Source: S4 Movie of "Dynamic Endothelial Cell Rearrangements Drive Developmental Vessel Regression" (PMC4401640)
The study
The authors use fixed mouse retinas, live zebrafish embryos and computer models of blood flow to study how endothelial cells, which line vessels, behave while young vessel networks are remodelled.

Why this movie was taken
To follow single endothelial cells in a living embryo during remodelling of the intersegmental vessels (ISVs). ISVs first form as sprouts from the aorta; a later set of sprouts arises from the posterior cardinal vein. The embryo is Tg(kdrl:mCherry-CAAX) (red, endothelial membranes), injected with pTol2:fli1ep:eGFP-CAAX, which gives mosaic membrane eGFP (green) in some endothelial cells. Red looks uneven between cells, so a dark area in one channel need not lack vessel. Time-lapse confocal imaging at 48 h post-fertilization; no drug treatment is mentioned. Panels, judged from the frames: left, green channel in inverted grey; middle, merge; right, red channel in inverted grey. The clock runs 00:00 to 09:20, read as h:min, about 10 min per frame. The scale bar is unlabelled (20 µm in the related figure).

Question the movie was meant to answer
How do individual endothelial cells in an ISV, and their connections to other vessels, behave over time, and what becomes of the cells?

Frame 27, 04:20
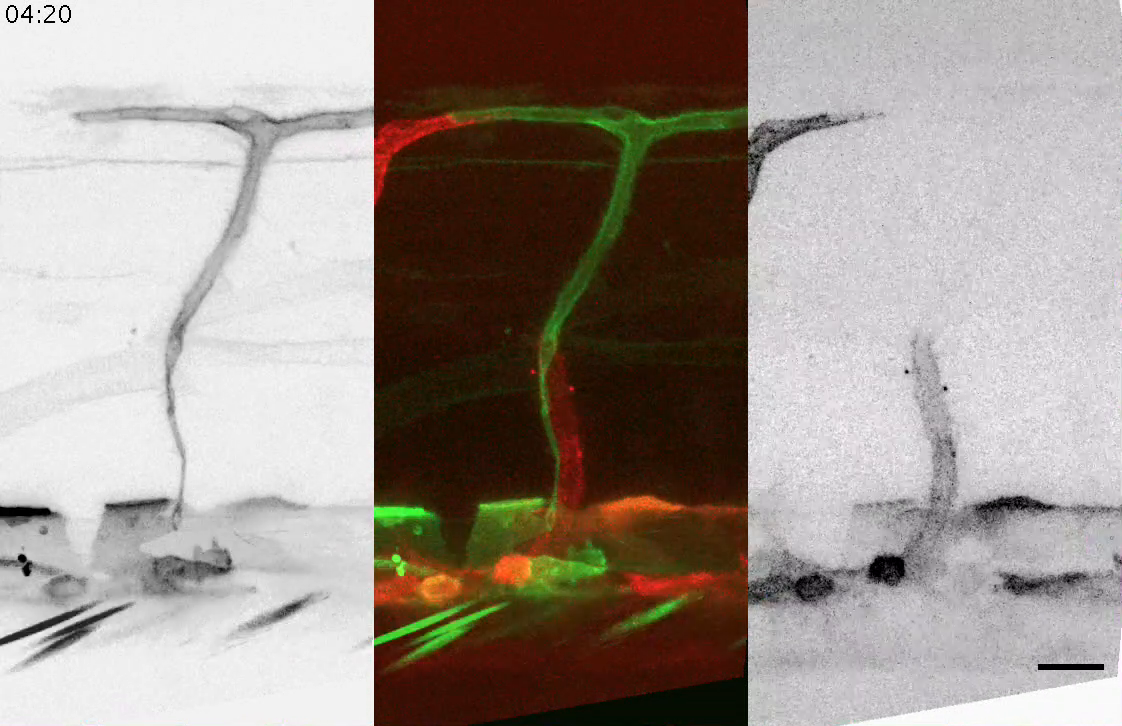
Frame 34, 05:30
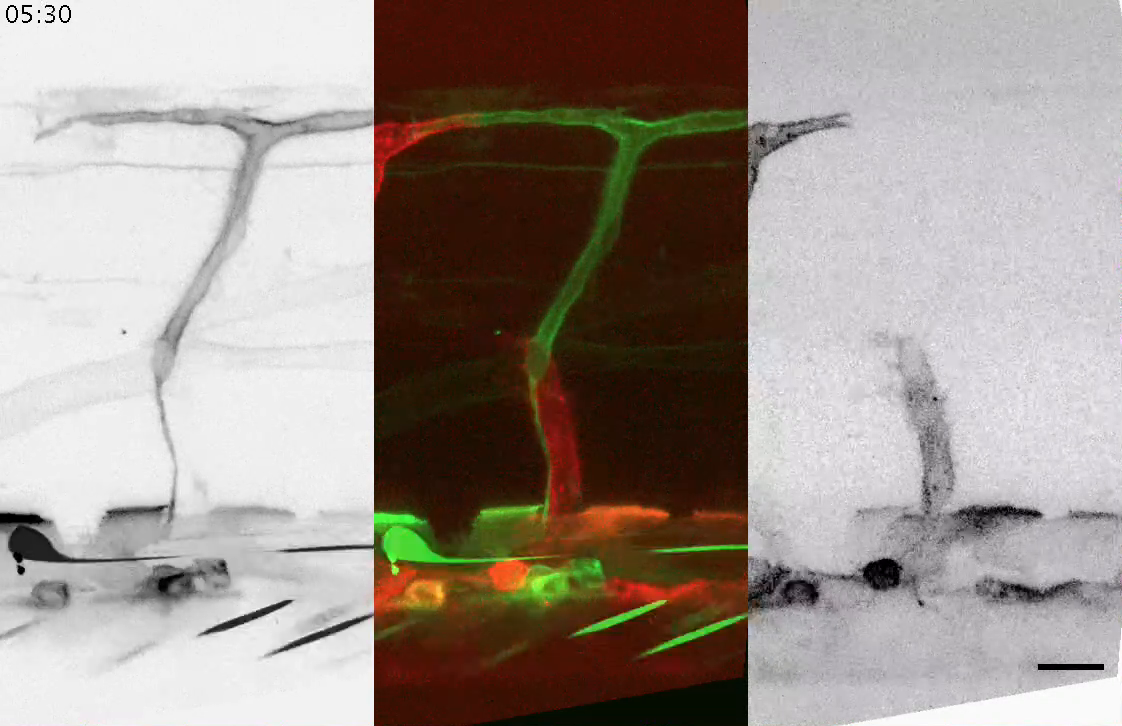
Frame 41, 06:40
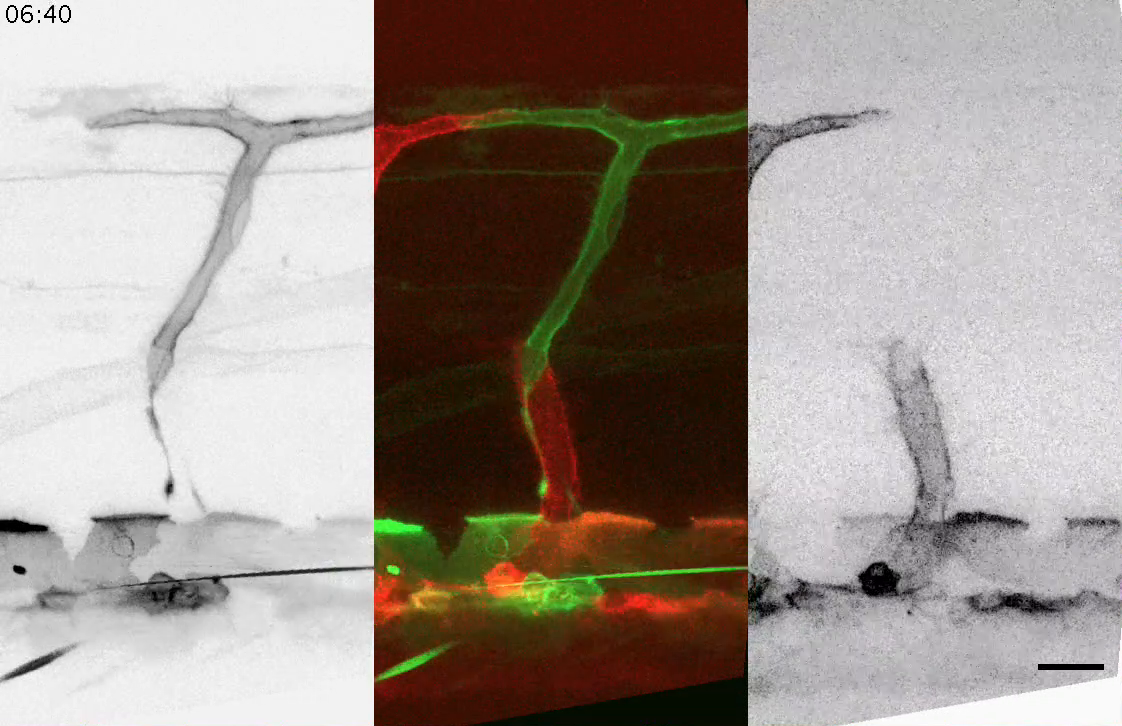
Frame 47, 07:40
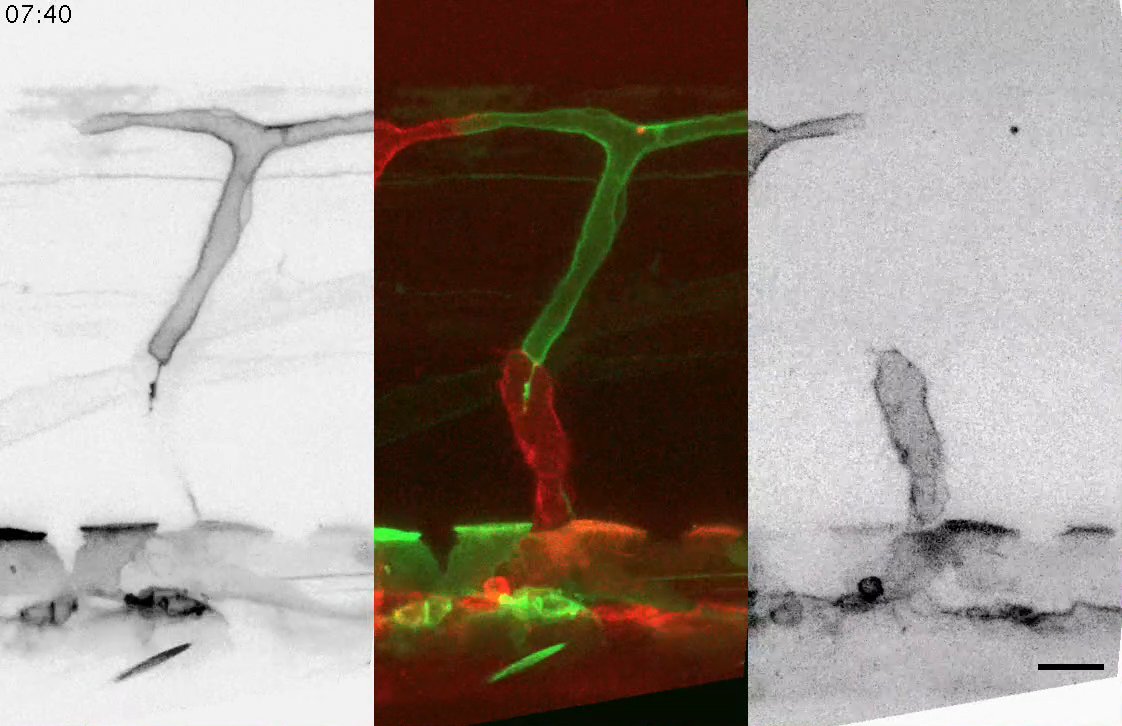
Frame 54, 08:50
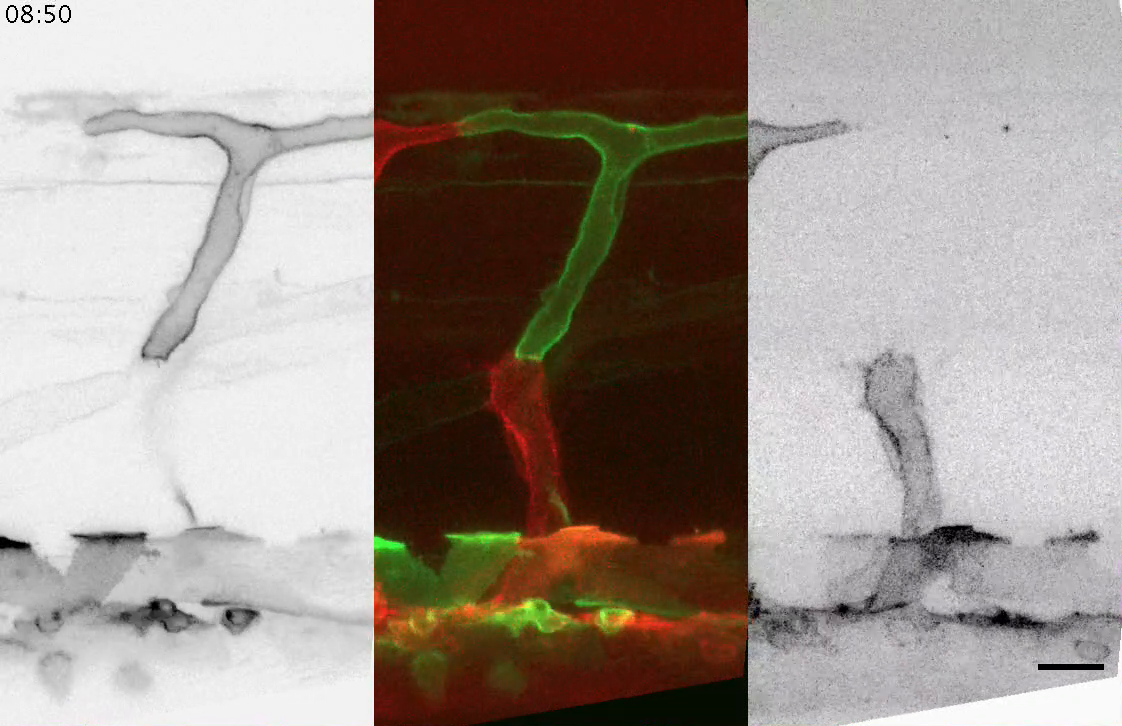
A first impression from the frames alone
A strongly mCherry-marked cell rounds up for hours beside the sprout base, then shrinks and is gone within about 20 min. Frames: a polygonal mCherry-rich cell sits here from the start, is compact and nearly spherical by about 04:10-04:30, stays so until 07:20, is clearly smaller at 07:40 and absent at 08:00. The notes do not follow it. Knowledge: at this age, endothelial cells of the aortic floor round up and leave as blood stem/progenitor cells (endothelial-to-haematopoietic transition, EHT). Inference: this may be an EHT exit, which would place cell loss from the axial wall next to a vessel being re-plumbed. Death, or departure of a cell that was only lodged there, could look alike. Rounding for about three hours is too long for ordinary mitosis.

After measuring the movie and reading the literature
Round aorta-floor cell moves rather than vanishing
In one fish embryo, one bright round cell on the floor of the main artery shrinks and sinks from view within about 30 minutes while similar red label appears beside it in or under the floor, which fits a cell dividing or leaving as a future blood cell, a known event here, although no test of its fate was possible.

This rests on one cell in one movie, and the tests that would fix its fate (haemogenic marker, nuclear label, z-stack, death sensor) cannot be run on the published file.

The cell is real. From 00:00 an mCherry-bright, GFP-poor cell lies at the boundary between aorta and cardinal vein, beside the place where the venous sprout crosses. It is compact for hours, about 10-11.5 µm, but angular with knobs and strands until about 07:00; it is clearly a smooth sphere in only three frames, 07:10-07:30. The stated three-hour rounding, and with it the argument against mitosis, is not supported.

Its end is more than a disappearance. From 07:30 to 07:40 its diameter falls to 0.75 of the previous value; the lowest of the preceding steps tested was 0.93. In the same frame red, GFP-poor label appears in the floor band just to the left, and within 20-30 min the red peak lies about 9 µm further left. Deleting the ball digitally at 07:50 would cost 19% of regional red signal; at 08:00 the signal had not fallen, and at 08:10 it was 6% down, with a similar fall in a floor control. Against this, more than half of the ball was display-saturated before it shrank, the total drifts down before and after, and another red cell could have moved in. Total loss is therefore unlikely, but partial loss is open.

The most likely reading is endothelial-to-haematopoietic emergence, perhaps with division, at about 50%. Age, place, compactness for hours and round shape match published floor cells that exit below the aorta, some dividing on the way (PMC6105311; PMC11136496). Ordinary endothelial mitosis is close behind at about 30%. Against emergence, no free precursor or resolved daughter pair is seen, and the ball projects mainly over the lumen, which the literature reports without flow and not in controls. Side projection of a ventro-lateral cell could explain this, but that is inference.

The source paper shows the cell unannotated in Fig 4B at 0, 4h40 and 6h20, and its absence at 9h00, without comment. S2 and S4 Figs show only mouse retina. None of three other movies can test it. No causal link with vessel remodelling can be drawn from proximity in one embryo. The probable event is already known; what this check adds is a correction: briefly spherical, and relocation-compatible rather than simply lost.

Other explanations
1) Ordinary endothelial mitosis with daughters flattening into the floor, about 30%. For: clearly smooth sphere for only 3 frames; abrupt size step; second red body. Against: compact for hours beforehand; no nuclear label; only one body stays round. The first reader's 'too long for mitosis' does not exclude this.

2) Venous-sprout base or vein cell, about 8%. For: the oblique red limb meets the floor at the ball, limb signal 107 to 124 in frames 46-57. Against: the label shifts left along the floor, not up the limb; the ball is much brighter than the sprout.

3) Death or engulfment, about 5%. For: shrinkage; dimming patch; saturation could hide signal loss. Against: smooth outline, no debris seen at 10-min sampling.

4) Wash-out of a lodged cell (or of one daughter), with another red cell moving in beneath, about 5%. For: the ball projects over the lumen; display saturation limits the conservation test. Against: wall-like shape from 00:00; no total-signal drop at 08:00.

5) Focus or drift artefact, about 2%. Against: floor, limb and roof remain visible; drift about 1 px per frame. Note that the roof control dims steadily (133 to 108, frames 46-51), so some label/focus decline exists.

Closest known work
Nearest: PMC11136496 (Torcq 2024, opened in passages). Same: round/ovoid EHT cells of the zebrafish aortic floor that never form crescents, dividing during emergence and leaving as sequential pairs. Differs: polarity/CD41 markers there, none here.

PMC6105311 (Lancino 2018, opened in passages). Same: kdrl:Ras-mCherry floor cells at 48 hpf, hours-long emergence into the sub-aortic space, one dividing with a daughter emerging later. Differs: luminal protrusion and luminal exit were seen in no-flow morphants; luminal exit never in controls.

PMC7904002 (Vash1, opened in passages): divisions in venous secondary sprouts; bears on the sprout rival only.

Not opened: PMC13020419 (sclerotomal cells entering the lumen; lead only), PMC8205915, PMC6737902.

Left as new: nothing established. Only an unproven luminal-looking shape and a one-off proximity to a remodelling ISV.

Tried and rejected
Fixed-threshold segmentation merged ball and floor. A large unregistered box was insensitive. Circle fits failed at frames 38 and 40 and frame 19 and were dropped; frames 26, 29 and 30 also gave irregular contours (CV 0.25-0.32). Digital removal of the ball was added as a positive control and column strips were used to separate the GFP-positive neighbour. Rejected as sole explanation: clean departure of all label by 08:00 and a three-hour sphere. Not rejected: partial loss hidden by saturation, or ordinary mitosis. S5 nuclear clusters could not be matched to a rounding event.

